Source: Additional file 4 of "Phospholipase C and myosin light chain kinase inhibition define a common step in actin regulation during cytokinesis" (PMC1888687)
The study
The authors add drugs to live, dividing crane-fly and Drosophila melanogaster spermatocytes and follow cytokinesis. The drugs include U73122, widely used as a phospholipase C (PLC) inhibitor but of debated specificity, a second, structurally unrelated PLC inhibitor, an alkylating agent and a myosin light chain kinase inhibitor.

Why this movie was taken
It is the Drosophila U73122 treatment. A spermatocyte from a third-instar larval testis, held in a fibrin clot and perfused with Insect Ringer's buffer at about 25°C, receives 10 µM U73122 at 3 min 20 sec, during cytokinesis; the drug is washed out at 18 min 20 sec. Single-panel phase-contrast time-lapse, 100× oil objective, no fluorescent marker. In phase contrast, mitochondria and parafusorial membranes appear dark and outline the spindle. The printed clock (hr:min:s.ms) runs from 0 to about 23 min 20 s. No scale bar is visible in the frames seen.

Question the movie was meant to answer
What happens to the shape of the dividing cell, its equatorial plasma membrane and its dark internal structures before, during and after exposure to U73122?

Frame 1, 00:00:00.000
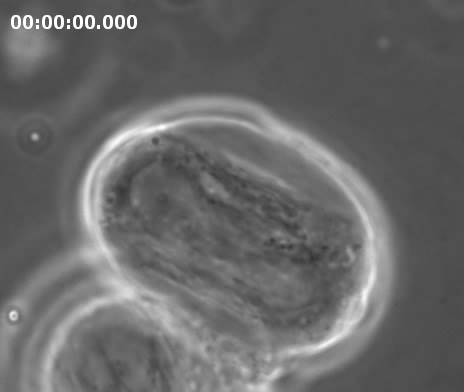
This spermatocyte is in the late stages of a meiotic division, probably anaphase to early telophase, and has not yet pinched in two. Mitochondria and parafusorial membranes run as dark strands from end to end along the spindle, curving around a paler, rounded zone near each pole. These zones are probably where the separated chromosomes and spindle poles lie, and the one in the half lying beside the neighbour's rounded body holds a faint dark body that may be chromatin. The cell is elongated along the spindle axis, but its equatorial membrane is at most slightly flattened, so ingression has barely begun, if at all. Clear cytoplasm still separates the membrane from the mitochondrial sheath on the free side.

In animal cells generally, signals from spindle microtubules activate RhoA at the equator, and actin and myosin II assemble there into a ring that draws the membrane inward. PLC cleaves PIP2, a lipid that helps anchor the ring to the membrane and is enriched at the furrow of Drosophila spermatocytes (PMC4006750), into IP3, which releases calcium, and diacylglycerol; calcium can in turn promote myosin activation. U73122, still 3 min 20 s away, tests whether furrowing needs this turnover, though its debated specificity limits what a response would prove. These minutes provide the cell's own untreated baseline.

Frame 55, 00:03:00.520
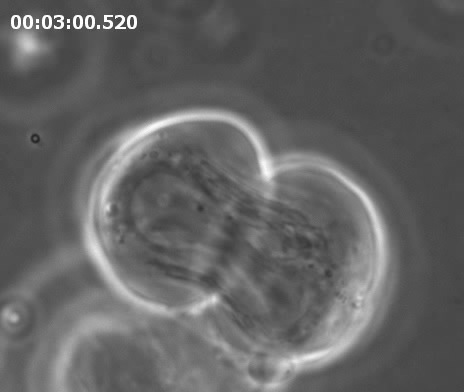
The spermatocyte is now in active cytokinesis before any drug arrives: its equatorial membrane has ingressed from a shallow notch, visible by about 0:40, to a deep cleft, leaving a waist roughly two-thirds of its starting width. The free side indents first. The side facing the neighbour shows a cleft by about 1:40, though cell contact hides its onset. The cell does not lengthen while its halves round up, which fits local equatorial constriction, probably by actomyosin, rather than stretching by the spindle.

The furrow has closed the clear cytoplasmic gap on the free side and gathers the mitochondrial and membrane strands into the waist. A dark band appears across the equator from about 2 min and sharpens; it could be midzone material being compacted or the furrowed cortex above or below focus. The paler polar zones persist, probably as telophase nuclear regions. With U73122 about 20 s away, the drug will meet a furrow already working, so the test becomes one of continued ingression rather than initiation.

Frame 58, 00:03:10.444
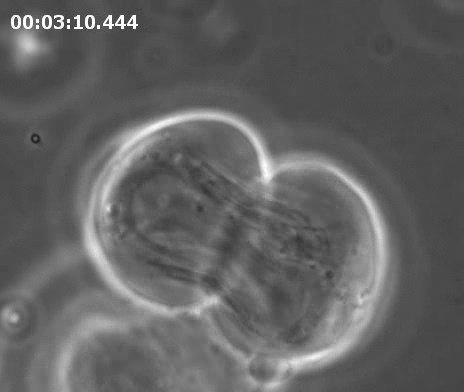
The furrow holds its deep cleft through these 10 seconds, the last interval before U73122 arrives. Any inward movement of its two tips is too small to separate from frame-to-frame variation. At the average pace of the preceding minutes, only a slight advance would be expected in this time, so the lack of clear movement does not mean that constriction has stalled.

The mitochondrial and membrane strands still run continuously through the waist, and the dark equatorial band still spans it between the furrow tips, so the spindle's surrounding sheath and the equatorial organisation are intact. The fine strands and granules in the daughter half beyond the furrow shift slightly, probably through ordinary cytoplasmic motion or small focus changes. This is effectively the pre-drug reference: a partly constricted cell with joined halves, against which a halt, slowing or reopening of the furrow can be judged.

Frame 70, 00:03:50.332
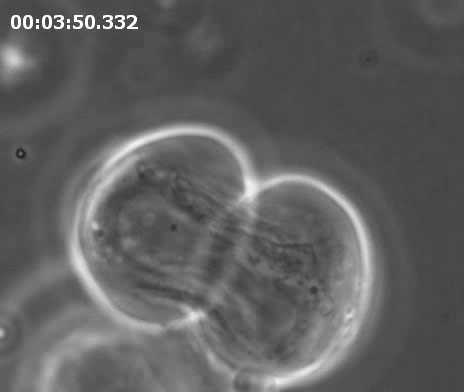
U73122 has now been on the spermatocyte for about 30 s, and its furrow is no longer clearly closing: the waist is about as wide as before perfusion, although the pre-drug pace would have predicted a modest further narrowing over these 40 s. This could be an early stall of the ring, but the view was lost to defocus during drug addition and a slight focus difference may hide a small advance, so later frames must decide. Equally, the equatorial membrane has not relaxed outward, so whatever holds the cleft is still working.

Mitochondrial and membrane strands still cross the waist, and the pale rounded zones, probably re-forming nuclei, persist in both halves. The dark equatorial band, now edged by lines running between the furrow tips, disappears in a different focal plane where the strands pass through uninterrupted. That favours furrow cortex above or below focus over a compacted midzone. The small shift of the cell together with its neighbour is not a response to the drug.

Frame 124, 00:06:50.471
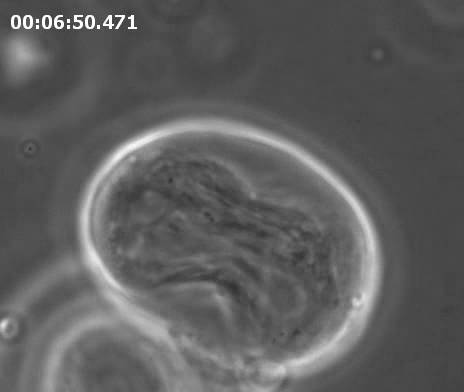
The furrow has failed under U73122: the free-side equatorial membrane has sprung outward, leaving one smooth oval cell. The earlier suspected stall looks real, because the free-side cleft stayed at about its pre-drug depth for nearly three minutes. At 4:00 a different plane resolves the dark equatorial band as a sharply edged line joining two crisp furrow tips, which identifies it as furrow cortex. Release then ran around the equator in well under a minute. The neighbour-side membrane still folded inward to a bright tip until about 6:00, wrinkling from 5:50, and flattened by 6:10. The dark band vanished between 6:10 and 6:20. The free side began to peel open at 6:20; at 6:30 a smooth contour at one depth overlay a cleft still held at another, and by 6:40 it was fully convex.

The mitochondrial and membrane strands still run pole to pole and keep their waist, with clear cytoplasm now filling the space out to the membrane. So the membrane gave way before the contents rearranged. A long hold followed by abrupt release suggests that the ring lost its anchorage or integrity and cortical tension rounded the cell, but actin is unlabelled. Impaired PLC signalling could explain this, as could reduced myosin activity or an off-target drug effect.

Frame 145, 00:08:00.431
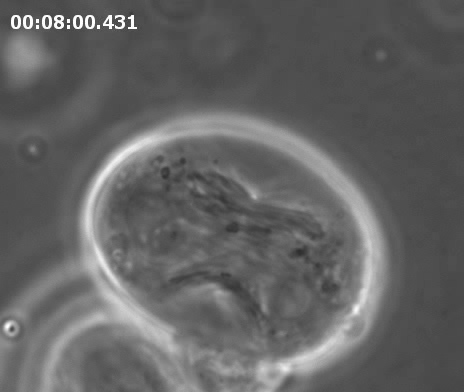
The spermatocyte settles into its failed state: with U73122 still present, the equatorial membrane stays smoothly convex and makes no new attempt to furrow. The free-side membrane still bulges outward slightly after the cleft has gone, and the fitted outline rounds from a length-to-width ratio of about 1.33 at 6:50 to 1.29 at 7:10 in a similar focal plane. Cortical tension is probably finishing the rounding that the lost furrow had opposed.

The mitochondrial and membrane strands still run between the halves and keep the imprint of the lost furrow, a sharp kink on the free side and a deep concavity facing the neighbour, without measurable widening. The membrane and the sheath have thus stayed uncoupled for over a minute. The sheath may hold its shape passively, perhaps braced by spindle microtubules. Alternatively, a ring remnant detached from the membrane may still be cinching it, which would favour lost anchorage over ring disassembly. Unlabelled actin and microtubules leave both open.

The dark granules that stand out in both halves from 7:20 appear as the focus changes, so they are not evidence of a drug response. A pale rounded zone, probably a nucleus, remains clear in the far half.

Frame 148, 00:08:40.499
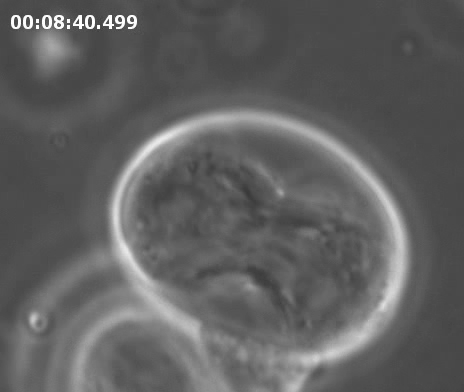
The spermatocyte stays in its failed state, about 5 min 20 s into U73122: the equatorial membrane remains smoothly convex on the free side, with no renewed ingression and no further rounding of the cell beyond focus-level differences. The cell and its neighbour shift together, so this displacement is not a drug response. With no re-furrowing about two minutes after the free side opened, the equatorial cortex is probably not rebuilding a working ring while the drug is present.

The mitochondrial and membrane sheath still carries the imprint of the lost furrow, with its free-side kink and opposite concavity about as far apart as before. This persistence shows that membrane recoil does not quickly pull the sheath outward, but it still cannot separate passive stiffness or microtubule bracing from a detached ring remnant. The strands look more broken and the dark granules have faded, most likely because the focal plane changed, so neither is evidence that the sheath is disassembling.

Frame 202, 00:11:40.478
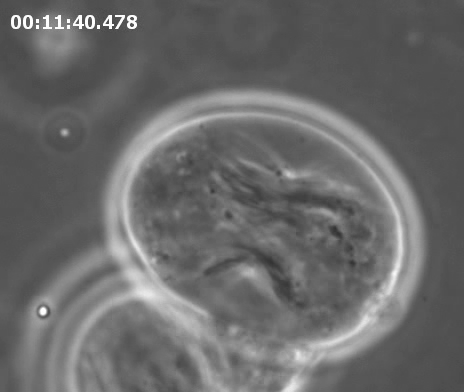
The spermatocyte holds its failed state for another three minutes: more than eight minutes into U73122, the equatorial membrane is still smoothly convex and has made no new furrow. Pale, rounded zones, probably re-formed nuclei, were discernible in both halves between about 9:10 and 10:10. The cell therefore probably keeps two separated nuclei in one shared cytoplasm. The double outline and prominent dark granules came with a focus change by 10:40, so neither is a drug response.

The mitochondrial and membrane sheath is not static. Its free-side kink stays put, but the neighbour-side concavity creeps inward, narrowing the waist by roughly 5 percent between 9:10 and 10:20 while the focal plane barely changes. Slow tightening with no membrane furrow outside it means that the sheath is not just a frozen imprint. A detached ring remnant could still be cinching it, or spindle microtubules could be bundling and drawing the strands together; clear cytoplasm pressing into the concavity is another possibility.

Faint lines fan from the kink into the clear cytoplasm toward the free membrane. They could be microtubule bundles, membrane strands, or tethers left as the cortex recoiled. If they are tethers, the sheath and membrane are not wholly uncoupled, but phase contrast cannot identify them.

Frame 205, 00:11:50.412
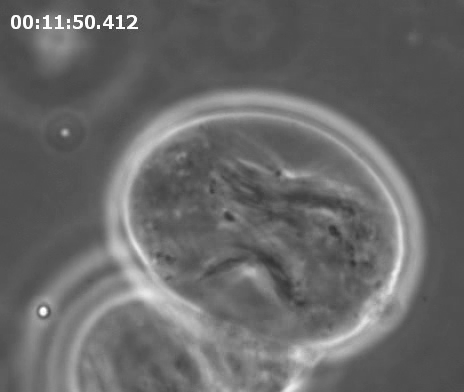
The spermatocyte does not visibly change over these 10 seconds: about eight and a half minutes into U73122, its equatorial membrane is still smoothly convex, and the mitochondrial and membrane sheath keeps its free-side kink and opposite concavity at the same separation. The faint lines from the kink toward the free membrane also persist, so they are not momentary, but their identity stays open.

A few dark granules, including one near the waist, look darker or slightly displaced while the long strands hold their positions. Small organelles may be jostling or moving locally in a still-fluid cytoplasm around a more stable sheath, but the contact with the neighbour also changes in sharpness, so a slight focus shift could account for much of this. So short an interval cannot tell passive sheath stiffness from a detached ring remnant. Washout, about six and a half minutes away, will test whether the cell can furrow again.

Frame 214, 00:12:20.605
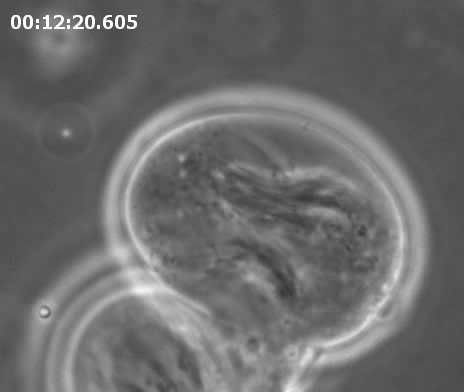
The spermatocyte remains a single, unfurrowed cell nine minutes into U73122. Its free-side equatorial membrane stays smoothly convex through several changes of focal plane, so no shallow furrow appears to have been hidden at the depths seen.

These different depths help with the interior. The mitochondrial and membrane sheath shows its free-side kink and opposite concavity in each plane, so the imprint of the lost furrow has depth and is not one bent bundle. At 12:00 to 12:10 the focal plane returns close to that of 10:20, and the waist is about 5 percent narrower than it was then, so the concavity kept moving inward. A sheath merely moulded by the former furrow would not be expected to tighten, so a ring remnant or microtubule bundling deserves more weight, although neither is labelled. Faint lines also fan from the kink at more than one depth, suggesting several fibres or a membrane sheet.

Pale rounded zones reappear in both halves at 12:00 to 12:10, supporting two separated, re-formed nuclei. The granules and the neighbour-side strands fade or sharpen with focus, so they report no organelle movement.

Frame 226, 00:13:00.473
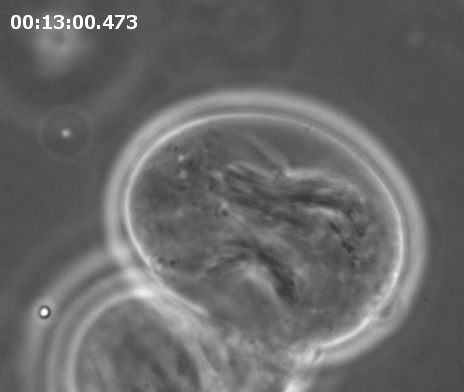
The spermatocyte stays arrested in its failed state nearly ten minutes into U73122, with a smoothly convex free-side equatorial membrane and no sign of a new furrow. The mitochondrial and membrane sheath holds its free-side kink and opposite concavity at the same separation, and the faint lines still fan from the kink, so neither has relaxed about six minutes after the free side reopened.

In the half farther from the neighbour, the sheath strands now appear to curve on into a row of dark granules bordering a paler area. These are probably mitochondrial fragments or vesicles lying along the old spindle boundary, around a likely nucleus. The row sharpens as granules near the neighbour fade, so a slight focus change probably revealed it rather than organelles gathering there. The strand beside the concavity likewise becomes traceable toward the other half, which supports a sheath that still spans both halves without saying what holds its waist.

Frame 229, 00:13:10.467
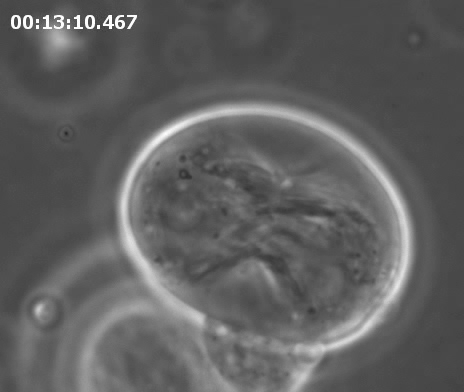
The spermatocyte does not visibly change in these 10 seconds, but a new focal plane shows its failed state more completely. A pale, rounded zone with a darker rim now lies in each half, strengthening the case for two re-formed nuclei in one undivided cell. Nuclear reassembly, if that is what these are, has therefore not been reversed along with the furrow.

The neighbour-side equatorial membrane, usually obscured by contact, is now traceable as a beaded line that bows gently outward, with clear cytoplasm between it and the sheath's concavity. Regression thus extends to both sides of the equator, at least in this plane. The mitochondrial and membrane strands still converge between kink and concavity at roughly the same separation, and fine lines still fan from the kink, so the waist persists without membrane holding it on either side. Stiffness, microtubules or a detached ring remnant all remain possible. The ring-shaped granules, probably vesicles or lipid droplets, were bright spots before and changed contrast with focus, so they are not newly formed.

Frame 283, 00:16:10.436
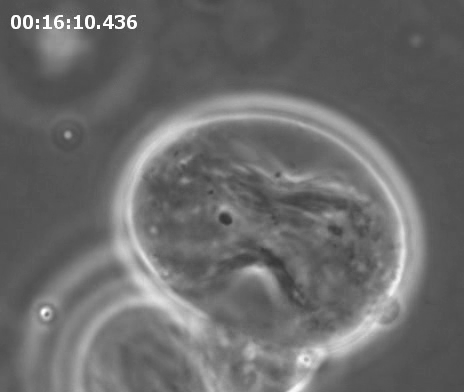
The spermatocyte stays locked in its failed state almost 13 minutes into U73122: through two clearly different focal planes, its free-side equatorial membrane remains smoothly convex, with no new furrow. The mitochondrial and membrane sheath keeps both its free-side kink and its opposite concavity, now more than nine minutes after the free side reopened. Its waist is steady to within a few percent from 13:10 to 14:20 in a nearly constant plane, so the slow inward movement seen up to about 12:00 has stopped. Whatever tightened the sheath, whether a detached ring remnant or bundling microtubules, is no longer visibly doing so, and the shape could now be held by a stiff or microtubule-braced sheath. Neither component is labelled.

By 14:40 to 15:10, strands can be followed from the neighbour-side half, arching over the concavity and on into the far half, so the two halves still share continuous contents with no sign of severing. A compact dark body stands out in each half from 15:40, but together with a large focus change. These are probably lipid droplets or other dense organelles, and cannot be taken as condensed chromatin. The small rounded bodies at the cell margin, possibly blebs, likewise vary with focus. Washout is about two minutes away.

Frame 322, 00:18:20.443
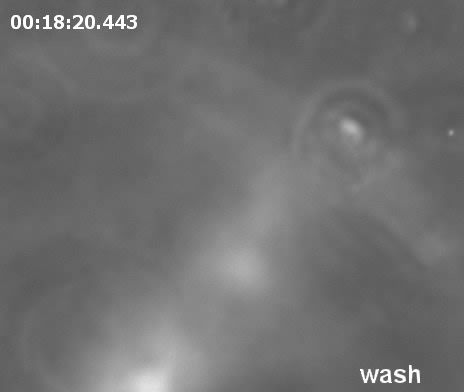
The spermatocyte reaches washout as one unfurrowed cell: through 18:10, the last clear view, its free-side equatorial membrane stays smoothly convex, almost 15 minutes into U73122. At 16:30 the neighbour-side membrane is also traceable as an outward-bowed edge, with clear cytoplasm between it and the sheath's concavity, which supports regression on both sides. The mitochondrial and membrane sheath keeps its kink and concavity until at least 17:40. Both look softer from 17:50 to 18:10, but with a strong focus change, so this is not evidence of relaxation.

The compact dark body blurs, returns and becomes ring-like as focus shifts, fitting a dense organelle or droplet rather than chromatin. A faintly rimmed pale zone beside it at 16:30 is probably the nucleus.

Perfusion has now defocused the cell completely, so its state at 18:20 is unknown. Recovery would suggest reversible inhibition. Continued failure would be ambiguous: U73122 contains a reactive maleimide that can bind proteins covalently, and other work describes it as an irreversible PLC inhibitor (PMC12364549), while the cell may also have passed its furrowing window.

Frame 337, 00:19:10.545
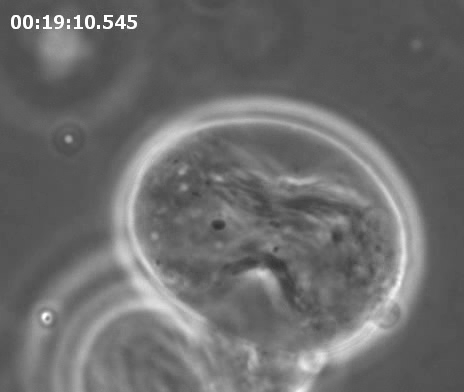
The spermatocyte shows no recovery in the first 50 s of washout. When focus returns by 18:50, it is still one undivided cell, with a smoothly convex free-side equatorial membrane and no new furrow. The neighbour-side membrane is unusually clear at 18:50 to 19:00, a smooth outward arc with clear cytoplasm between it and the sheath's concavity. This is the best evidence yet that regression is complete on both sides. The smaller, bean-like outline at 18:40 is a different focal plane, not a contraction.

The mitochondrial and membrane sheath keeps its free-side kink and neighbour-side concavity, so the softening at 17:50 was indeed focus. Its shape also survived perfusion, which fits a stiff or braced sheath. A faintly rimmed pale zone beside the compact dark body at 18:50, probably a nucleus, again suggests telophase has progressed. This is too soon to call the block irreversible: drug may remain inside, and a ring would need rebuilding.

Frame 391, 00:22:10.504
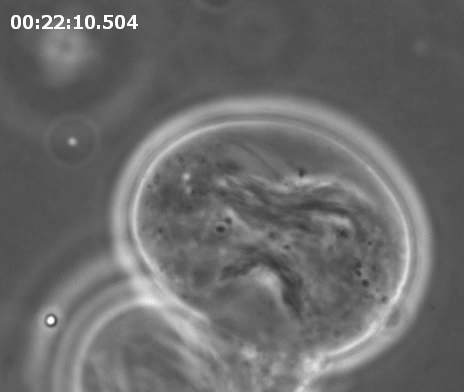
The spermatocyte still does not recover almost four minutes after washout. That is longer than the roughly two minutes its original furrow took to go from shallow notch to deep cleft, so a promptly reactivated ring should have shown itself by now. Instead, the free-side equatorial membrane stays smoothly convex in every focal plane, and the neighbour-side membrane again forms an outward arc at 19:40 and 21:10. Lingering or covalently bound drug could explain this, as could a closed window for furrow signalling; the movie cannot separate them.

The mitochondrial and membrane sheath keeps its kink and concavity without clear widening. In the far half its strands hook around the pole side of a paler area at 20:40 and 21:40, and a faintly rimmed pale zone is visible in the near half at 21:10, consistent with two nuclei in one cytoplasm. Fine lines still cross the clear cytoplasm near the kink. The sharper granules come and go with focus, so they do not show a response to washout.

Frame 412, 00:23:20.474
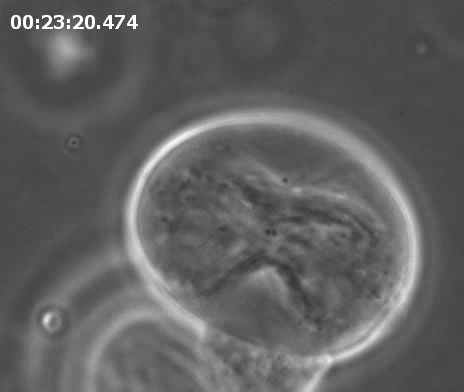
The spermatocyte ends the movie as one undivided cell, five minutes after washout, with no sign that a furrow has been rebuilt. Its free-side equatorial membrane stays smoothly convex through several focal planes, and at 23:10 to 23:20 the neighbour-side membrane is a continuous, gently outward edge against the neighbour's granular cytoplasm. The slightly smaller outline reflects focus, not contraction.

The mitochondrial and membrane sheath keeps its kink and concavity, about 17 minutes after the free side reopened. Its waist is about as narrow as at 12:00, roughly a sixth narrower than just after the furrow opened, so it tightened early and has neither tightened further nor relaxed since. A dark strand arches unbroken over the concavity from one half to the other, so the halves still share their contents. Early tightening points to a ring remnant or microtubule bundling, and the long hold afterward to a stiff or braced sheath; the movie labels none of these.

Overall, U73122 was followed by a stalled, then regressed furrow, while the interior kept its waist. That fits a need for continuing PLC activity to hold the membrane in, but off-target alkylation, reduced myosin activity or a closed furrowing window remain possible in this single cell.

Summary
Cytokinesis couples a contractile cortex to the plasma membrane. In animal cells, spindle signals activate RhoA, and an actomyosin ring draws the equator inward. PLC cleaves PIP2, a lipid that helps attach the ring and is enriched at the furrow of Drosophila spermatocytes (PMC4006750), producing calcium-releasing IP3 and diacylglycerol.

This spermatocyte began nearly unfurrowed, notched by about 0:40, and narrowed to about two-thirds of its starting waist by 3:00. U73122 arrived at 3:20. The free-side cleft then held its depth without clear advance for almost three minutes. The neighbour-side fold flattened between about 6:00 and 6:10, the cortex across the waist let go by 6:20, and the free side opened between 6:20 and 6:40. The cell then remained undivided and became rounder over the next two minutes. Its mitochondrial and membrane sheath kept a waist, which tightened until about 12:00, while pale rounded zones, probably nuclei, appeared in both halves. No furrow returned between washout at 18:20 and 23:20. The ring probably lost anchorage, integrity or force, but actin, myosin, PIP2 and calcium were not visualized.

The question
Before U73122, the cell formed a deep equatorial cleft (0:00 to 3:10). During exposure the cleft stalled (3:50 to 6:00), then regressed within about 40 s, leaving a convex equatorial membrane (6:40 onward), while the dark strands stayed continuous and pinched (6:50 to 18:10). After washout, neither the cell's outline nor its strands recovered their earlier arrangement (18:50 to 23:20).

The movie answers the descriptive question clearly for the free side. It is less direct for the neighbour side, where contact obscures the fold, and for fine internal detail, which changes with focus. It cannot establish PLC as the cause: this is one cell, without a vehicle control, and U73122 may act off target. Companion movies help: an untreated Drosophila spermatocyte keeps its furrow to the end of a 43-minute record, and one given the unrelated PLC inhibitor ET-18-OCH3 also loses its furrow. After about 1.5 min of ML-7, a partly regressed furrow deepens again within about four minutes of washout, so regression is not always final; the much longer U73122 exposure here makes the lack of recovery hard to compare.

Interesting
1. The sheath outlives the furrow and goes on tightening. Its waist persists from 6:50 to 23:20, and in matched focal planes it narrows by roughly a sixth between 6:50 and 12:00, almost wholly by inward movement of the neighbour-side concavity, then holds. I am confident of the narrowing, not of its cause: a detached ring remnant, bundling microtubules or cytoplasm pressing into the concavity could all do it. Imaging myosin and tubulin, then cutting the waist with a laser or depolymerizing microtubules, could distinguish these.

2. The furrow holds, then releases around the whole equator in about 40 s, apparently from the neighbour side toward the free side. I am confident of the abrupt release, less so of the order, given cell contact. A local anchorage failure that spreads could explain it. Isolated cells with membrane, PIP2 and myosin markers would test this.

3. Nuclear reassembly probably continues despite furrow failure, since pale rounded zones persist in both halves. This would separate nuclear exit from membrane ingression, with moderate confidence. Histone and lamin markers would confirm it.

